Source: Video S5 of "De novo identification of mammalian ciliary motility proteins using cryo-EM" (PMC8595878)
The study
The authors examine the molecular architecture of mammalian motile cilia by cryo-EM, and use zebrafish and mouse mutants to test the roles of two small candidate ciliary proteins, Pierce1 and Pierce2.

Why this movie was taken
It compares live cilia on tracheal rings cut from adult mice (10-14 weeks old according to the movie label; 10-12 in the methods), cultured overnight and filmed at 37°C. Images are greyscale, with no fluorescent marker. There are eight panels in two rows. Top: A wild type, B Pierce1+/- (heterozygous), C and D two examples of Pierce1-/- (null). Bottom: E wild type, F Pierce2+/-, G and H two examples of Pierce2-/-. Recording was at 500 frames per second with a 60X objective on an inverted Olympus IX71 and a Photron MC 2.1 FastCam. Playback speed, real duration and scale are not given, and no clock is printed. The file has 640 frames.

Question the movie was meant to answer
How do tracheal cilia move in each genotype, and does their movement differ between wild-type, heterozygous and null mice?

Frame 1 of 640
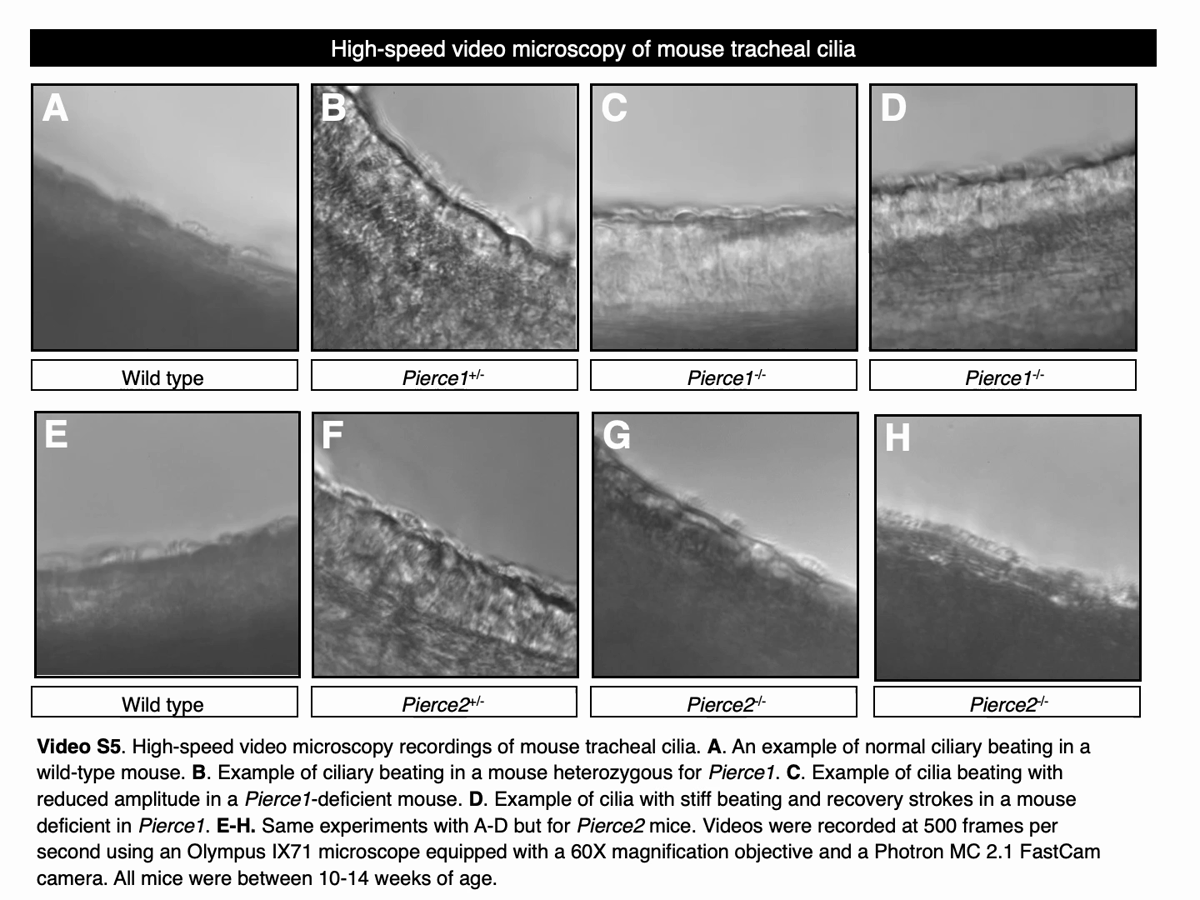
Multiciliated cells line the cut edge of each tracheal ring, and their cilia normally drive mucus along the airway. Each cilium is built on nine doublet microtubules around a central pair. Outer dynein arms slide neighbouring doublets and supply much of the power and beat frequency, while inner arms and regulatory complexes shape the bend, giving a fast, extended effective stroke and a curled recovery stroke. Structural work places Pierce1 and Pierce2 inside the doublet's A-tubule, where they contact the outer-arm docking machinery through the tubulin wall. Losing either could therefore weaken dynein anchoring, and these nulls test how much beating survives.

All eight epithelia, nulls included, carry a fringe of cilia on the luminal surface, seen unlabelled by refraction; in one Pierce2 null, short tufts stand out clearly. Neither gene is thus strictly required to build cilia, which leaves motility as the question. The uneven fringe probably catches cilia at different stroke phases, but one still cannot separate beating from resting cilia, or show amplitude or stiffness. The caption's reduced amplitude and stiff strokes in Pierce1 nulls remain to be checked. Tissue thickness and focus differ between rings, so fringe clarity is not a genotype effect.

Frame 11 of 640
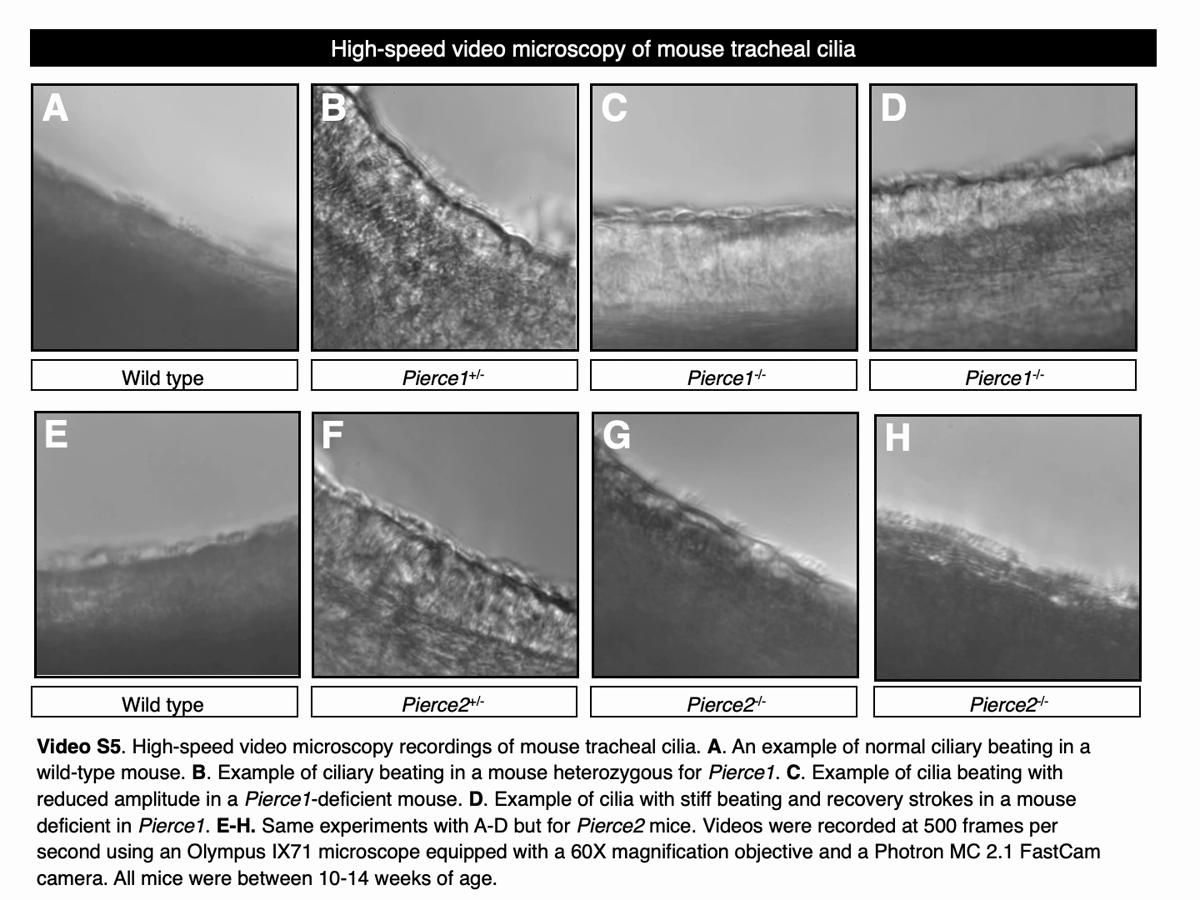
Dynein still bends axonemes that lack either Pierce protein: cilia changed posture in both knockouts over this interval. In the first Pierce2 null, blurred tufts separate into splayed, hair-like bundles. In the second Pierce1 null, slanted tufts at one end merge into a smoother, lower fringe, while a tuft near the other end straightens outward. In the second Pierce2 null one clump leans further along the surface, but most of the fringe shifts little. The wild-type fringe in the upper row lowers its arched clumps against the epithelium. The tissue beneath stays in place, so the cilia themselves are moving, not the ring.

The first Pierce1 null moves too: ripples rise and sink along its low fringe, so its cilia are not pausing. One smooth arch keeps its outline throughout; it is probably a bulging cell surface rather than cilia, and says nothing about stroke amplitude.

Mouse airway cilia at 37°C averaged about 19 Hz in other work (PMC9178357). If no recorded frames were skipped, these few images would cover about a fifth of such a cycle, little for a wild-type fringe that goes from arched to flat. Residual outer arms or inner arms probably power the null strokes; stiffness cannot be judged yet.

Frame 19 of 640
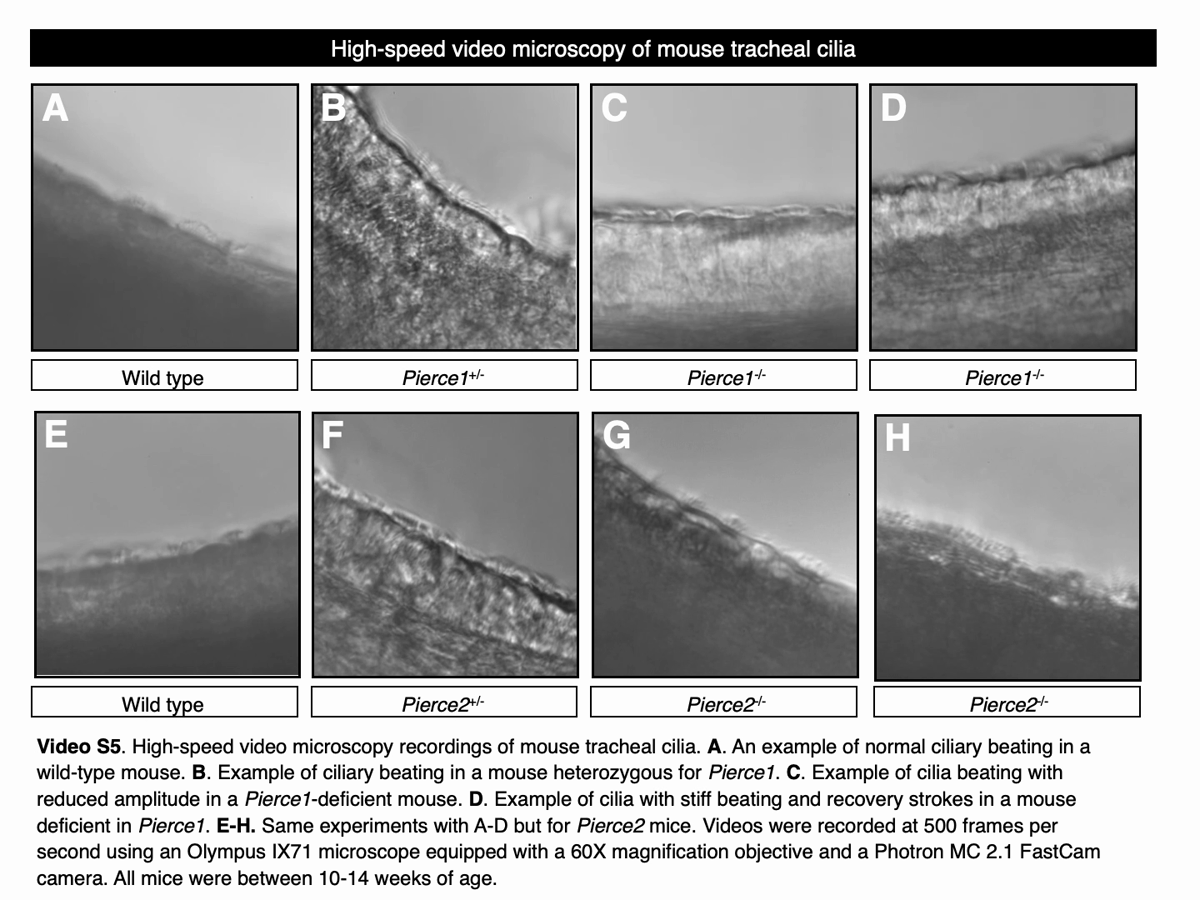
Wild-type cilia have re-extended: the upper-row fringe, flattened a moment ago, is back in arched clumps by frame 15-17 and still raised at 19. A fall followed by a return to the starting posture is what cyclic dynein-driven bending should give, with doublets sliding on one side of the axoneme and then the other.

The nulls also move. In the second Pierce1 null, the smoothed fringe breaks up again into slanted tufts much like those at the start, so it too has gone through roughly a cycle. In the second Pierce2 null, the clump that leaned along the surface rounds up and stands more upright. The first Pierce2 null keeps its tufts splayed, with changes of tilt. The first Pierce1 null goes on rippling close to the surface, so those cilia beat, although whether the stroke is smaller than normal cannot be read from a low fringe.

The wild-type cycle takes about 14 movie frames, or seven distinct images. If every recorded frame were shown, that would be about 70 Hz, well above the 19 Hz mean for mouse airway at 37°C and above the 52 Hz maximum for airway and ependymal cilia together in one study (PMC9178357). Recorded frames were therefore probably skipped in this ring's clip, and I would not read absolute frequency from it.

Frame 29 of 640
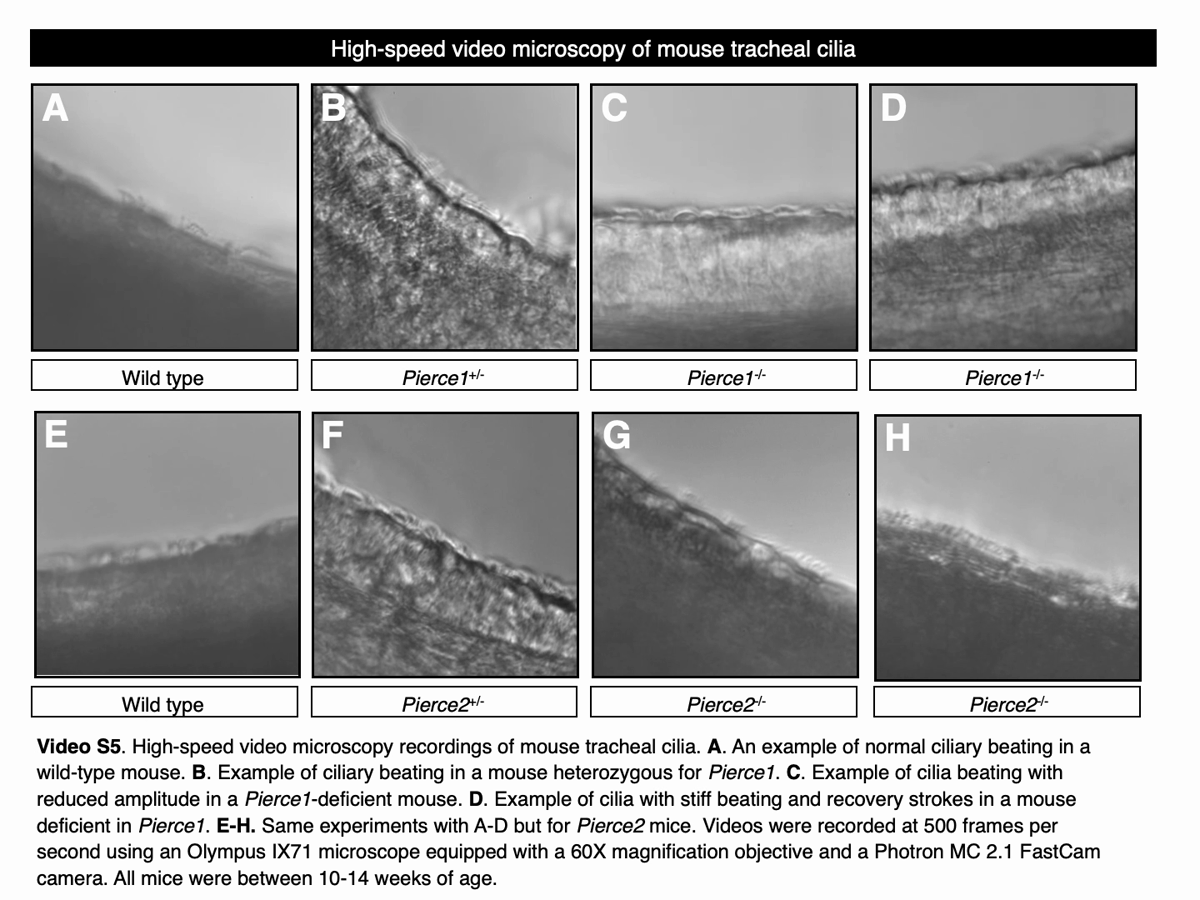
Cilia in the first Pierce2 null now leave the splayed posture: tufts along the upper part of the edge blur and tilt through the first half of the interval and lie lower by its end. This revises my impression that they stay mostly erect; they were probably passing through one phase. Dynein in these axonemes can therefore drive a sizeable swing without Pierce2, although posture alone does not show that the stroke is normal.

Wild-type cilia in the upper row complete another fall and rise: the clumps are low and indistinct around frames 23-25, then arched again by 29, with one slender tuft projecting. Two similar cycles in succession make this a steady beat, not a single twitch. The Pierce2 heterozygote also reshapes its fringe, raising small clumps midway along the edge.

The second Pierce1 null changes as much as before, its tufts smoothing around frame 25 and separating again by 29. That is about the tempo of the wild type in the same row, so its cilia are not slow, though a stiff stroke could keep a normal tempo. The first Pierce1 null goes on rippling beneath a nearly fixed outline. In the second Pierce2 null, the upright clump leans over again.

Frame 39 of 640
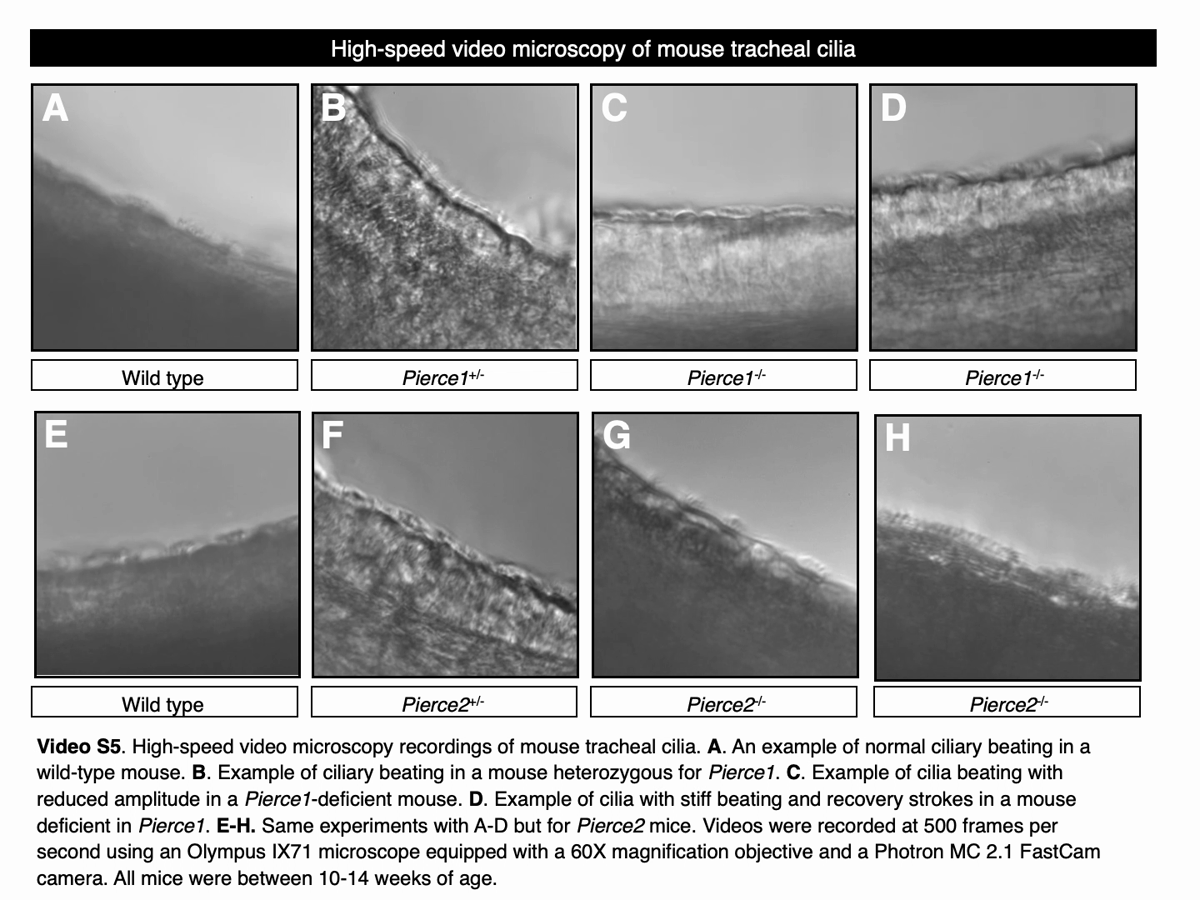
Cilia in the first Pierce2 null re-erect: the low tufts separate gradually and stand as splayed, hair-like bundles only at the end of the interval. With the earlier splayed and fallen phases, this is a return to a similar posture about 21 movie frames later, so dynein without Pierce2 can drive repeated bending. If every recorded frame were shown, that would be nearly 50 Hz, fast for airway at 37°C. The last tuft along the same edge is slower: its arched outline at the start broke into a comb and is only now coming back, so neighbouring groups of cilia do not share one rhythm.

Upper-row wild-type cilia drop again to a lower, less distinct fringe, a third fall. The Pierce2 heterozygote regains the rounded clumps it had at the beginning, so its cycle spans most of the movie so far. The second Pierce1 null keeps cycling between slanted tufts and a smoother fringe, and the first Pierce1 null keeps rippling.

In the second Pierce2 null, one stretch at the upper end of the edge has only crept since the start, while cilia beside it have gone through more than a cycle. Its cilia are perhaps inactive and pushed by neighbours, or beat toward the viewer; this is not evidence for a genotype effect by itself.

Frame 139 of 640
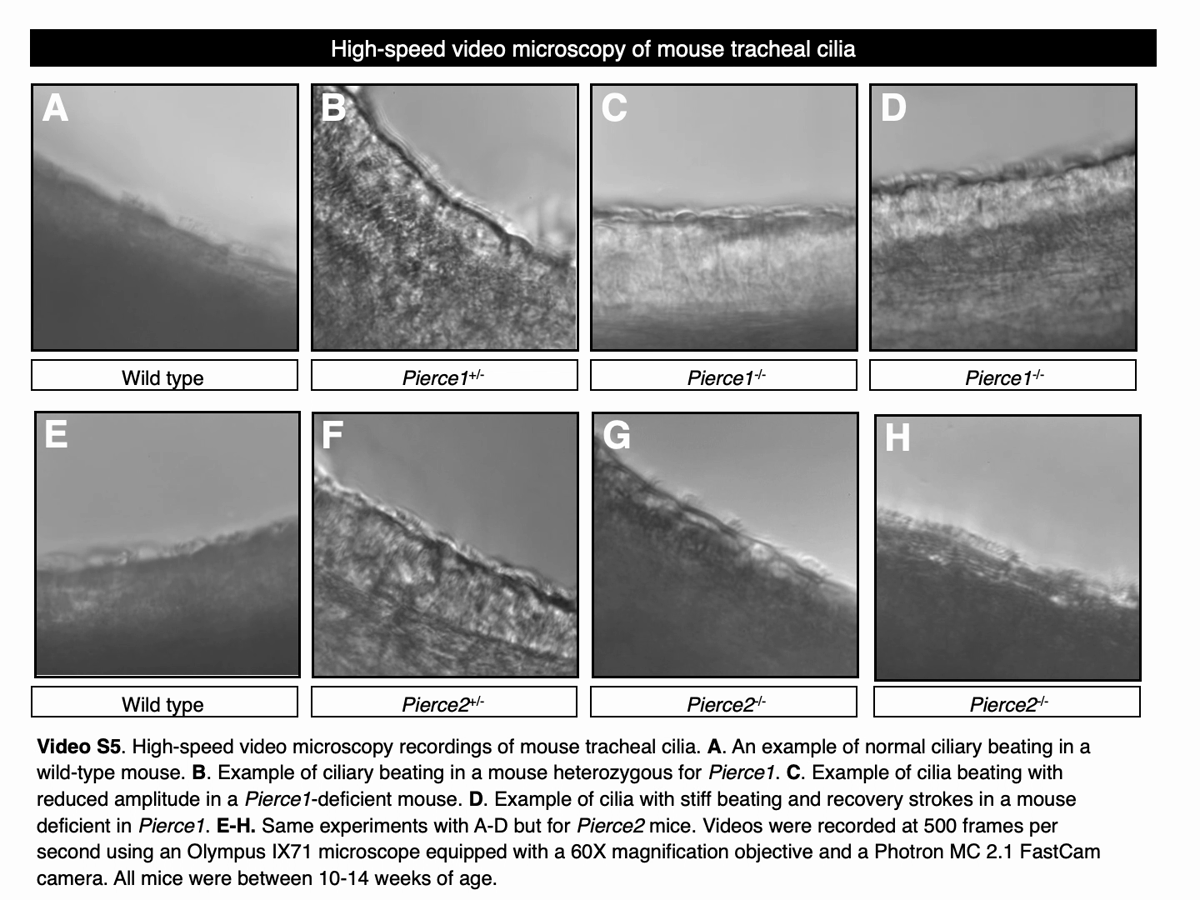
Beating continues in Pierce1 and Pierce2 nulls, so losing either protein does not exhaust the axoneme's ability to bend over these cycles. In the first Pierce2 null, the middle tufts still swing every 20-22 movie frames, whereas the last tuft along the edge takes about 50, so the groups drift in and out of phase. One cell's cilia can thus run at less than half the pace of another's on the same ring. The wild types also vary between groups, but less.

One exception persists: the stretch at the upper end of the second Pierce2 null still only creeps while its neighbours complete several cycles. Lost dynein, local damage from cutting, or mucus could each explain it.

The first Pierce1 null still ripples close to the surface. I leaned too heavily on its low fringe earlier: the heterozygotes and the lower-row wild type also hold low fringes here, so height alone cannot establish reduced amplitude.

The two wild types differ almost twofold in movie frames per beat, about 14 against 26. Rings of one genotype should not differ so much, so the clips may not share a sampling rate, and tempo cannot be compared safely across them. Enough dynein probably stays docked in each null to sustain most beating.

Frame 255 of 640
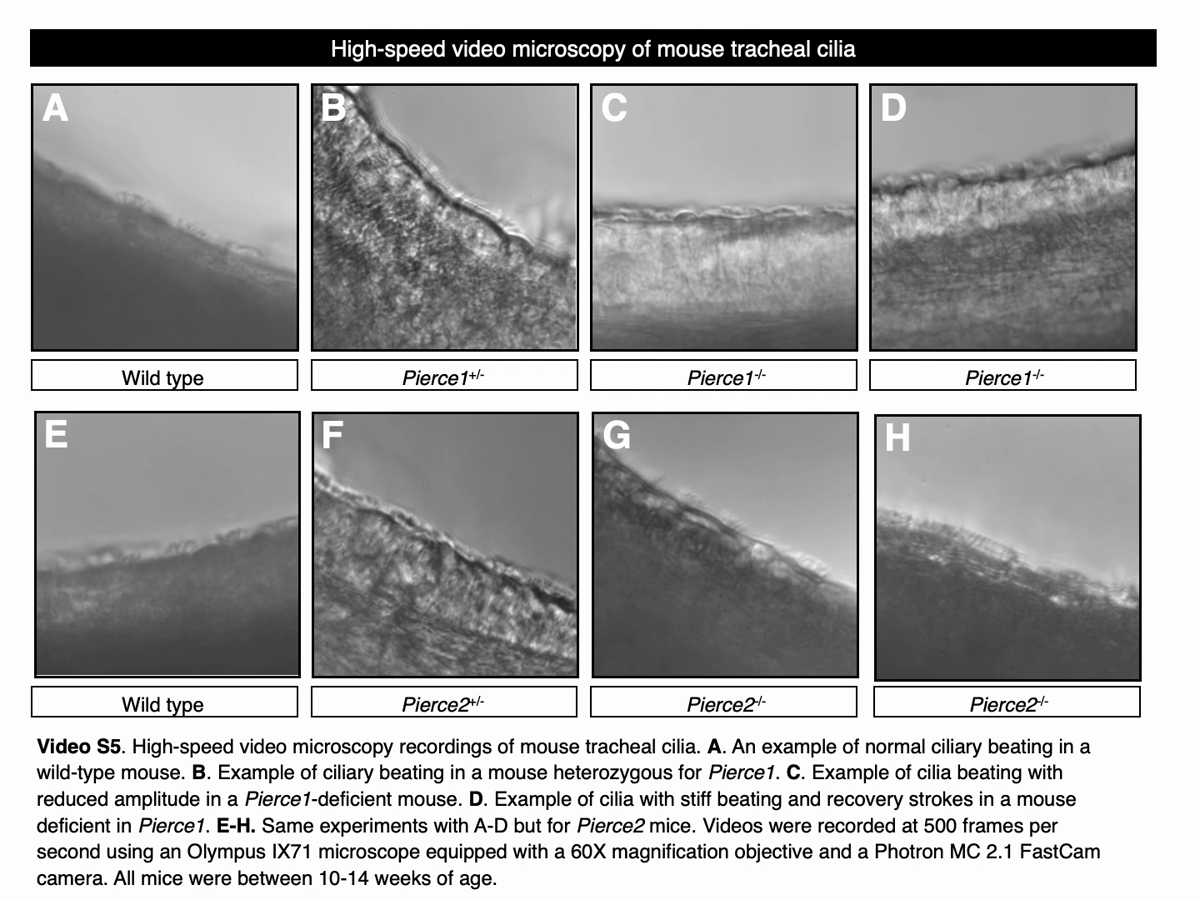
Beating holds a steady state: cilia in wild types, heterozygotes and both nulls keep cycling at the pace they had before, and no ring loses its fringe. The axonemes show no slowing over this stretch, so ATP supply and the dynein still docked are enough to sustain bending without either Pierce protein alone. The slow stretch in the second Pierce2 null remains the exception, its fringe drifting gradually while adjoining cilia beat about every 28 movie frames.

The first Pierce2 null again moves between tilted and projecting tufts, each group at its own rhythm. The first Pierce1 null ripples regularly, about every 22 movie frames, without raising comparable tufts. That regularity rules out a pause; it does not measure amplitude, because the viewing angle may hide part of the stroke.

Motion is also not the same as clearance. Weak or stiff strokes can cycle regularly yet push little fluid, and no tracer here reports flow. Other work linked Pierce1 loss in mice to left-right defects (PMC4917697), so nodal cilia may tolerate its absence less well. There is a precedent: without CFAP53, node cilia are immotile, while tracheal cilia largely keep their outer arms and beat, with a smaller angle and lower frequency (PMC7817014). Stiffness in the second Pierce1 null remains unresolved.

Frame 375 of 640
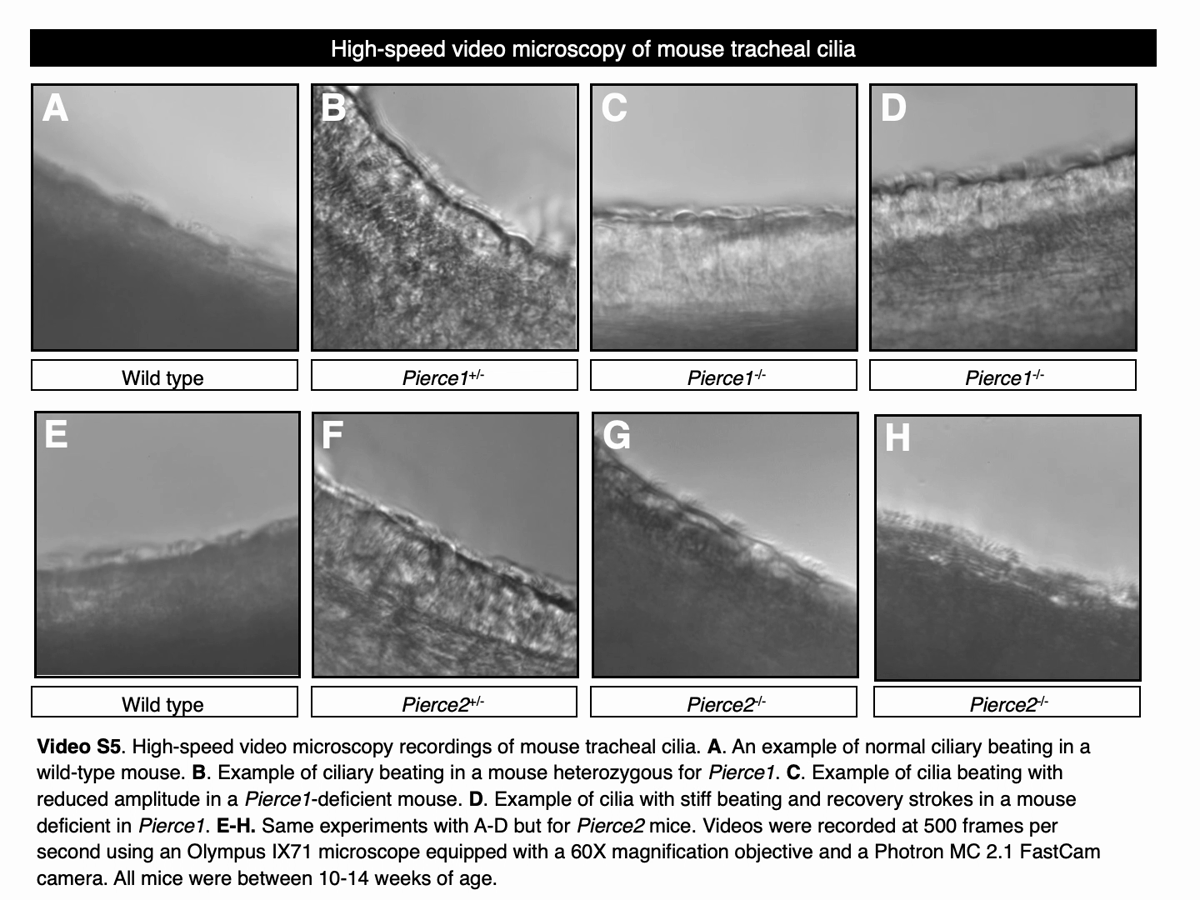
The tissue state has not changed: all eight epithelia keep their ciliary cover and go on beating at a steady pace, so neither null slows over these further cycles. In the first Pierce2 null, splayed tufts still tilt and re-erect, and the slow tuft at the end of the edge stays slow. Such stable differences between neighbouring groups suggest that each cell sets its own pace, rather than passing fluctuations. The creeping stretch of the second Pierce2 null still shows no clear beat.

The second Pierce1 null again raises small tufts along its edge. The first Pierce1 null keeps rippling at low height; its most prominent arch has not moved, which fits a bulging cell surface and not cilia held in a small swing.

The two Pierce1 nulls therefore continue to look different despite sharing a genotype. Partial loss of outer-arm docking could vary between cells or animals, but viewing angle and focus could also produce the contrast. Low, reshaping fringes in the heterozygotes show that their cilia move too, though not that one gene copy gives a normal stroke. Stiffness in the second Pierce1 null still cannot be judged from posture alone.

